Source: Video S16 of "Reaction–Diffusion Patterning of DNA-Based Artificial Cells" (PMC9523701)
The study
The authors build membraneless artificial cells, which are spherical condensates self-assembled from cholesterol-modified DNA nanostructures. They use diffusing DNA strands to place different molecules in concentric regions. No living cells are involved.

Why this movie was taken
It tests a patterned artificial cell with two functional regions. The inner "nucleus" carries a DNA template with a T7 promoter; the surrounding "shell" carries capture strands able to bind the RNA encoded by the template. T7 RNA polymerase, NTPs and the dye DFHBI are supplied in the surrounding solution. Zoomed-in view of one artificial cell: bright-field (grey) overlaid with faint confocal fluorescence. Cyan: fluorophore on the bridging strand that anchors the template, marking the nucleus. Orange: Broccoli RNA aptamer, fluorescent when bound to DFHBI. The printed clock runs from 00h30min41s to 16h00min44s over 32 frames, about 30 min apart if evenly spaced; it probably counts from reaction start, but this is not certain. Scale bar 20 µm.

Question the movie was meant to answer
Where and when does aptamer signal appear, and do the size and appearance of the artificial cell change or stay the same over time?

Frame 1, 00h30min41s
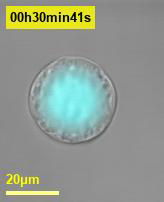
This artificial cell is a condensate of cholesterol-tagged DNA nanostructures, held together by hydrophobic contacts between the cholesterols rather than enclosed by a membrane, so enzymes and small molecules could enter directly from solution. Its division of labour is written in DNA: a bridging strand anchors the T7 template in the nucleus, while capture strands wait in the shell. T7 polymerase should bind the promoter, consume NTPs and release Broccoli RNA, which lights up only once it has folded and bound DFHBI. Transcripts diffusing outward should then hybridise in the shell, so the experiment asks whether product made in one region is retained in another, and whether the body withstands that loading.

At about half an hour the template region is established but no product is detectable. The bridging-strand fluorophore fills the centre and fades gradually over several micrometres, as expected if diffusing strands set the boundary, leaving a peripheral zone with little of it. No aptamer signal stands out in nucleus, shell or medium; transcription may have begun below detection. The condensate is round, about 33 µm across, with a smooth outer edge; the granular texture beneath it probably reflects uneven DNA packing or small solvent-filled pockets.

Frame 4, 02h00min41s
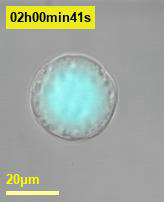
The artificial cell has begun to accumulate RNA, though the signal is still at the edge of detection. By two hours a very faint Broccoli ring lies in the inner shell, just outside the nucleus, where none was evident at half an hour; the medium shows no comparable signal. Transcripts are therefore probably leaving the nucleus, or being made by polymerase reaching its outer fringe, and being held by capture strands faster than they escape.

The bridging-strand fluorophore has meanwhile lost about a fifth of its strength over 90 minutes, while the medium around it brightened. Broccoli signal would add to it rather than remove it, so bleaching by repeated imaging or slow loss of strand is more likely. The template region keeps the same extent and soft boundary as it dims, so the anchored strands are not measurably redistributing into the shell.

The condensate stays about 33 µm across with its granules in place, and the altered rim contrast fits a small focus shift, so no swelling or disassembly is evident so far.

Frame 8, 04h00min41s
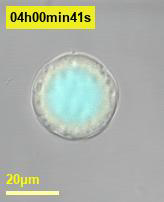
The artificial cell is now clearly accumulating Broccoli RNA in its shell, which supports the tentative reading at two hours. The aptamer signal strengthens gradually: the faint ring already runs all the way round by about two and a half hours, is plain by three and is roughly four times its two-hour strength by four, while the medium stays dark. Folded, dye-bound transcripts are therefore being retained faster than they are lost, most simply by hybridising to capture strands.

The ring is strongest just outside the nucleus and weaker toward the rim. Transcripts leaving the template region probably meet free capture strands there first and bind before travelling further, although an optical section away from the equator would also leave the rim dim.

The nucleus keeps its width and soft fringe, while its bridging-strand signal falls to about three-fifths of the starting level. A fall that preserves the profile fits bleaching, or an even loss of strand, better than strands spreading outward. A weak aptamer signal also appears evenly over the nucleus; it could be RNA inside or light from the shell above and below. The condensate remains about 33 µm across with its granules in place, tolerating this early RNA loading without visible swelling.

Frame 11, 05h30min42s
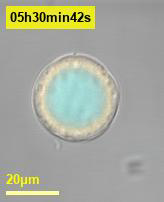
The shell keeps loading with Broccoli RNA, so its capture sites are not yet saturated, and T7 polymerase in the nucleus is most likely still making transcripts. Over 90 minutes the aptamer signal rises step by step in a continuous ring that becomes more even in strength around the cell. That symmetry fits RNA spreading outward in all directions from a central source.

The ring also fills outward: its brightest zone and its outer edge both move roughly half a micrometre toward the rim, although the extreme rim remains dimmer. Uniform brightening of an already graded ring would not shift its shape, so this fits inner capture strands filling first and later transcripts travelling further before they bind. A section moving toward the equator could also widen the ring, but it should widen the nucleus too, and the nucleus keeps its width.

The bridging-strand signal has fallen to about half its starting level, more than the slightly darker image explains, so bleaching or some strand loss continues. Overlapping aptamer signal would not remove it, and the weak aptamer signal over the nucleus is still far below that of the shell. The condensate remains round and about 33 µm across.

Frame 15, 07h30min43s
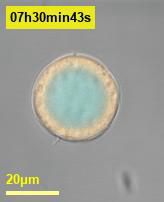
The shell's capture strands are now holding Broccoli RNA across almost the whole shell, including the outer zone that had lagged. The aptamer signal rises steadily over these two hours, and its outer edge advances by about a micrometre toward the rim. Uniform brightening alone would have kept the earlier contrast, and a section shifting toward the equator would have widened the nucleus, which did not happen. Progressive filling is therefore the best reading: as inner sites become occupied, later transcripts probably diffuse past them to free strands farther out. Hopping of bound RNA between sites, or polymerase working nearer the surface, could also contribute. The continued rise suggests that transcription and capture still outpace loss, and the medium remains without visible signal.

The nucleus keeps its width while its bridging-strand signal sinks to a little over two-fifths of the start. Bleaching or slow strand loss would do this; overlapping aptamer signal would add light rather than remove it. A weak, even aptamer signal does lie over the nucleus, so some RNA inside remains possible. The condensate stays round and about 33 µm across, so the added RNA is accommodated without visible swelling.

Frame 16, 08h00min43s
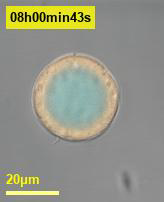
The artificial cell keeps its Broccoli RNA in the shell, with no clear redistribution over this half hour. The aptamer ring remains continuous and reaches nearly to the rim, while the medium still shows no aptamer signal, so capture continues to hold transcripts against escape. The whole image is slightly darker, yet the shell stands out from the medium at least as well as before, which fits a small further gain in bound RNA. The gain is much smaller per half hour than at four or five hours, so capture sites may be running short or transcription slowing; one short interval cannot show which.

The nucleus looks darker partly because the whole image does, but its bridging-strand signal also falls slightly more than the medium, continuing the decline seen from the start. It keeps its width and soft boundary, so this still looks like bleaching or even strand loss rather than mixing with the shell. The condensate stays round and about 33 µm across, with most shell granules still in place. Its cholesterol-linked DNA network is therefore holding its structure with the RNA on board.

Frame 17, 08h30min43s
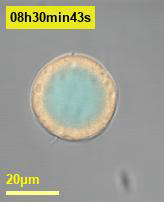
The shell still holds its Broccoli RNA, with a small further gain over this half hour. The aptamer signal looks brighter and reaches the rim all the way round, but the nucleus and medium brighten too, so much of the apparent rise is a change in overall image brightness. What remains is a gain of only a few per cent, mostly in the outermost shell, so slow capture is probably still finishing there. The medium shows no aptamer signal to suggest that the shell is overflowing.

The nucleus brightens with the background, so part of its darker look at eight hours belonged to the image. Its bridging-strand signal stays at about two-fifths of the starting level, however, so the long decline is not undone and bleaching or strand loss remains the likely cause. The nucleus keeps its width and soft boundary, and the condensate stays round and about 33 µm across, with recognisable shell granules in place, so its DNA network shows no swelling or loosening.

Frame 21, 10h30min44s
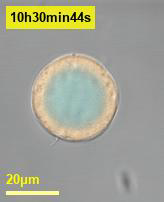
The shell has reached a plateau in visible Broccoli RNA. The aptamer ring stays continuous out to the rim over these two hours, but the steady rise has stopped and the signal even slips by several per cent. Capture strands may be nearly full, with surplus transcripts escaping into a medium where they are too dilute to see. Alternatively, transcription may have slowed as NTPs ran down or polymerase lost activity, leaving bound RNA in place. The small slip could be slight RNA loss, dye bleaching or limiting DFHBI; no aptamer signal appears in the medium to point to release. In every case, loss from the shell must be slow or largely balanced by new capture.

The nucleus keeps its width and soft boundary, while its bridging-strand signal falls further, to about a third of the start, against a similarly bright medium. Bleaching or even strand loss therefore continues after the aptamer signal has stopped rising, so the dimming does not follow RNA loading. The condensate stays round and about 33 µm across, and its main granules persist, so the loaded DNA network shows no swelling or breakdown.

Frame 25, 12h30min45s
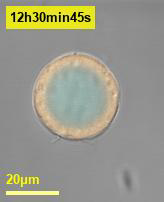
The shell continues to hold its Broccoli RNA at the plateau. The aptamer ring stays continuous and steady for another two hours, so the slight slip before ten and a half hours has not become a continuing loss. Unbound transcripts would probably diffuse out of a shell only a few micrometres thick within minutes, so lasting retention points to stable RNA–DNA hybrids, or to continued transcription replacing what leaks away. It also argues against rapid RNA degradation. In the related Spinach aptamers, light-switched DFHBI can leave the RNA and the signal loss is reversible (PMC8016939); exchange with fresh dye may likewise help this signal survive repeated imaging.

The inner border of the ring does not advance, so capture strands are probably staying in the shell. The bridging-strand signal drops to about a quarter of its starting level, more than the darker medium explains, while the steady ring shows no matching fall. Bleaching of its fluorophore would explain that difference, though loss of the strand itself is not excluded. The condensate stays round and about 33 µm across, with its main granules in place.

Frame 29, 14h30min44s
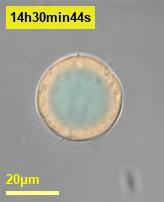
The shell stays at its Broccoli plateau for another two hours, so about six hours have now passed with no change beyond the slight slip before ten and a half hours. The ring remains continuous to the rim and the medium shows no aptamer signal, so the RNA is still retained. Whether polymerase remains active cannot be read from a steady ring, because full capture strands and stalled transcription would look the same.

The DNA network itself probably behaves more like a gel than a freely flowing droplet. Recognisable granules keep their places in the shell, and a slight flattening of the rim beside one granule cluster, about 0.4 µm deep, persists instead of rounding out. Such slow rearrangement would help keep anchored template and capture strands from mixing, in line with the unmoved nucleus–shell border. The nucleus looks a little paler as the medium brightens, yet its bridging-strand signal has slipped slightly again. The decline is slowing as less fluorophore remains, as first-order bleaching or strand loss would predict. The condensate remains about 33 µm across.

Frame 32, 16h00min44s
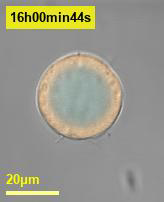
The shell ends the movie still holding its Broccoli RNA at the plateau. Over these last 90 minutes the aptamer ring stays continuous to the rim, and the slight dimming of shell, nucleus and medium together gives no evidence of RNA release. Visible loading thus ran from about two hours to eight and a half, followed by some seven and a half hours of retention, with no aptamer signal seen in the medium. Captured transcripts probably remain hybridised, though slow replacement by continuing transcription cannot be excluded.

The nucleus keeps its width and soft boundary, so template and capture regions have not visibly mixed. Its bridging-strand signal ends at about a fifth of its starting strength. Because the profile kept its shape throughout, bleaching is the simplest cause, but even loss of strand cannot be excluded. The weak aptamer signal over the nucleus remains, from RNA inside or from the shell above and below. The slight rim flattening is still present and the main granules hold their places, in keeping with a gel-like network. At about 32–33 µm across, the condensate has taken on its RNA without measurable swelling or disassembly.

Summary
This artificial cell is a membraneless condensate of cholesterol-tagged DNA nanostructures that works as a small production-and-storage system. Its nucleus anchors a T7 template, and its shell carries strands that capture the encoded RNA. Polymerase, NTPs and DFHBI come from the surrounding solution, so transcripts presumably form at the template and diffuse outward until they hybridise.

At 00h30 the nucleus was established but no Broccoli signal was detectable. A faint ring just outside the nucleus at about 2 h was unmistakable by 3–4 h. It then strengthened and spread toward the rim until about 8h30, probably as inner capture sites filled. After a slip of several per cent by 10h30, the shell held its RNA at a visible plateau to 16h. Full capture strands, exhausted NTPs, inactive polymerase or limited DFHBI could each explain that plateau. Meanwhile the bridging-strand fluorophore in the nucleus faded steadily from the start to about a fifth of its strength, without spreading. The condensate stayed round, about 33 µm across, with its two regions distinct.

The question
The movie answers clearly where aptamer signal appears and whether size changes, and partly when. Broccoli accumulates in the shell: absent at 00h30, faint at 2 h, unmistakable at 4 h and 5h30, rim-filling by 7h30–8h30, and retained through 12h30 and 16h. The medium never shows aptamer signal. A weak signal over the nucleus, far below that of the shell, could be RNA inside or light from the shell above and below. Onset is limited by detection and by the uncertain zero of the clock. Diameter stays within about a micrometre of 33 µm, and the granules keep their spacing. Appearance changes through shell loading and the fading of the nuclear fluorophore. The movie does not show where transcription occurs, or that capture strands cause retention, without template-free and capture-free controls.

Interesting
First, the shell fills from the nuclear border outward (4 h to 8 h), with the ring's outer edge advancing about 2 µm. This could be a binding front, with transcripts captured at the first free sites. Confidence is fairly high: the nucleus kept its width, which a shifting optical section would not allow, and other cells in the paper's fluorescence-only movies fill the same way. Radial profiles from z-stacks at different capture-strand densities would test it.

Second, the nuclear fluorophore fades to about a fifth while its profile keeps its shape. The fading begins before Broccoli is visible and continues after the shell stops loading, so it is not a by-product of RNA signal. Artificial cells of different sizes in the fluorescence-only movies fade by a similar fraction, which favours bleaching over strands escaping by diffusion. I am sure of the change, less so of its cause. An unilluminated control and recovery with fresh labelled strand would distinguish them.

Third, a thin filament attaches to the surface at about 5h30–6 h, and a second is visible by about 12h30; neither is there at 00h30. Loose particles drift past or settle nearby in the same period, so debris is the simplest reading. Shed DNA is possible, as is magnesium pyrophosphate, a common precipitate of in vitro transcription (PMC7948468). Confidence in any link to transcription is low. Adding pyrophosphatase, omitting polymerase and staining for nucleic acid would test these options.

